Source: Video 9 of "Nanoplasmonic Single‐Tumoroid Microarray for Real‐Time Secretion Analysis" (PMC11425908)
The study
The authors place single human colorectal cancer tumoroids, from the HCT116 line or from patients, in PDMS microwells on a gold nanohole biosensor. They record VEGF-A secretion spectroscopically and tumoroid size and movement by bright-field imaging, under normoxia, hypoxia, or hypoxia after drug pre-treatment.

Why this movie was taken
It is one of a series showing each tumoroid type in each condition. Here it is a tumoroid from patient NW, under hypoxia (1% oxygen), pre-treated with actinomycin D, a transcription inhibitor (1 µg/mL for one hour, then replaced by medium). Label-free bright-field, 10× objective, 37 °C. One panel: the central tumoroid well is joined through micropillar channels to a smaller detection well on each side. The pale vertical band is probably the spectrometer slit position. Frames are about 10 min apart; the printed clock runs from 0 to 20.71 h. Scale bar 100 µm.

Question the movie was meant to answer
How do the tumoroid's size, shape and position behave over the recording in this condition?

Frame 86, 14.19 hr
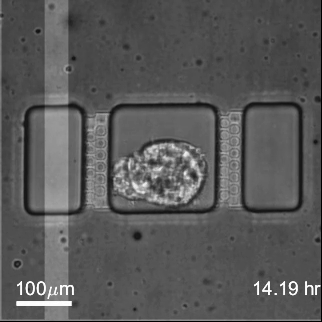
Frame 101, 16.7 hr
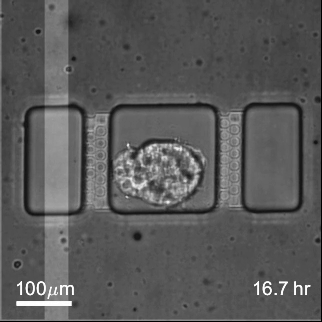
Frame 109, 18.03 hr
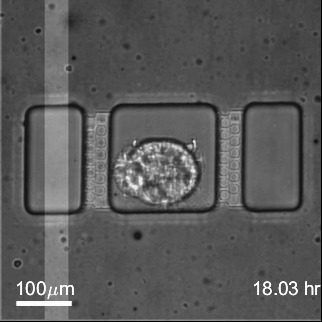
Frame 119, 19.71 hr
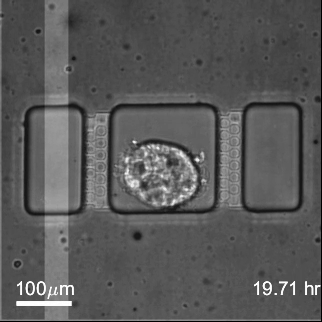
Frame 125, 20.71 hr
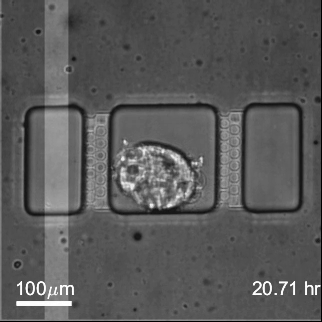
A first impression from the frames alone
The dense core turns and withdraws inside a loose surface layer that follows it only partly. Seen: after about 18.5 h the grains of the core turn together by about 15° and the dense lobe-side edge pulls off the wall. The bead at the junction stays almost in place until 19.71 h. In the last hour the core moves back toward the lobe's wall while the forked projection hardly moves sideways. A thin pale fringe is left on the lobe side and pale arcs or bubbles lie on the far side. Pale material on opposite sides suggests one envelope, not two separate blebs. Inference: a compacting core may be delaminating from an outer layer of damaged cells, or from residual matrix or basement membrane, and slipping inside it. The background describes a single tumoroid body and would not predict two mechanically separate compartments. A planar turn combined with rolling, or projections stuck to the well, could give a similar view.

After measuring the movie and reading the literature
Drug-treated tumour ball turns; loose fragments trail behind
Late in one recording a drug-treated tumour ball turned by about 16 degrees as one solid body while loose material on its surface followed only in part, which looks more like ordinary shedding than a core slipping inside one continuous skin.

Untested first: no stain shows cell death, matrix or adhesion; the well walls hide any layer at the left and bottom of the tumoroid; and there is one movie per condition, so nothing here can be credited to actinomycin D.

The motion is real in this one NW tumoroid. After registration a static spot stays still and static focus shows no step. Interior texture fits one rigid body in every step (at least 120 of 128 patches in frames 109-125). It turns clockwise by about 16° to frame 123, then back by about 3° as the body shifts left. Texture contracts only about 4%. The dense left edge withdraws and partly returns, with granular material left outside it.

The surface marks do not behave alike. The bead stays within 3 px where nearly 8 were predicted, then tilts and jumps left while the core is almost still. The fork mostly turns with the core, though its mismatch reaches 6 px at the end. Their spacing grows 30%, which a stiff shared shell would not allow; a stretchable layer could.

A shell was sought directly. In 5 of 5 top sectors, at each of four late frames, texture just outside the dark rim is 1.1-2.2 times that of empty well, whereas the fork and right arcs give 8.7-18.7 times. So there is no visible loose layer over the top, and the claim of one envelope is not supported. It is not excluded elsewhere, or if pressed tightly to the core.

The pale zones also seem to have separate origins by eye: a crescent at the upper right from frames 70-80 that becomes the fork and arcs, and the loosened side lobe at the left. Thin outlines at both places in frames 84-105 speak for a partial skin and count against my reading.

A body moving against fixed debris was seen in 1 of 5 other movies (Video 6). Some surface bumps or debris appear in 5 of 5, including both NW movies without the drug. A rough screen finds rim motion differing from core motion in 6 of 6 movies and does not single this one out.

The paper plots size and centroid displacement from filled masks and describes no such turning in the passages read; the Figure S9 picture could not be opened. The nearest work opened, PMC6997397, shows dense HCT116 spheroids shedding dead outer cells, or carrying a corona of them, after radiation or heat. What remains new is small: one tracked turn of a body against lagging surface pieces. Optical sections with membrane, viability and laminin stains would decide it.

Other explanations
1) Core slipping inside one continuous envelope, about 7%. For: pale material on opposite sides, bead lag, thin outlines at two places; PDTs were grown in medium with 1-2% Matrigel. Against: nothing above blank-like texture outside the top rim; bead and fork separate by 30%. A layer pressed tightly against the core, or below resolution, would escape this test.
2) A surface sheet peels locally at the upper right, with lobe remains at the left, about 17%. For: crescent, thin outline, fork. Against: 10x bright-field cannot tell a sheet from blebs. It is a close relative of the leading explanation.
3) Rolling out of plane, about 5%. For: some shear and contrast change inside. Against: the rigid in-plane fit is good, static focus is steady. Small rolling is not excluded.
4) Stage, focus or registration artefact, below 1%.
Six-movie rim screen: rim residual exceeds core residual in 6 of 6, so rim mismatch is general. Ratio calculated from that call: main 1.48, second highest; NW hypoxia 2.1, others 1.41-1.47. It neither singles out this movie nor favours either reading.

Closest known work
Nearest: PMC6997397 (opened at passages). HCT116 and CAL27 spheroids: after radiation a dense structure stays while dead cells leave the outer layers; after heating, shed dead cells form a corona close to the body. Same: dense body with loose outer material in time-lapse. Differs: radiation or heat, days, death stained with PI. Left as new: only the tracked turn of one body against lagging surface pieces, in one tumoroid.
PMC8358442 (opened at passages): ovarian cancer spheroids with a basement-membrane-like collagen IV and laminin coat; shows such a coat can exist; no core slip in the passages read.
PMC3280152 (opened at passages): gemcitabine DNA damage restricted to the outer spheroid layer until 48 h; sections, no motion.
Eight searches showed no title or opening with a core slipping in a shed layer; a narrow search, not proof of absence.

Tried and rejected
Automatic outline merged with the well frame; its area and axis values were not used. First shell test cut off the empty upper well and used a contaminated corner as one blank; replaced by a check. In a check the 99th percentile of the blank (about 14) was inflated by wall edge, so the comparison uses the blank median. Rim screen is rough (cropped masks; inliers 0.80 in Video 12) and does not discriminate. Some arc patches hit the search limit. Corrected from the first version: rightward centre shift is 1.5 px, not 2.3. Drift, focus step and repeated frames rejected as causes.

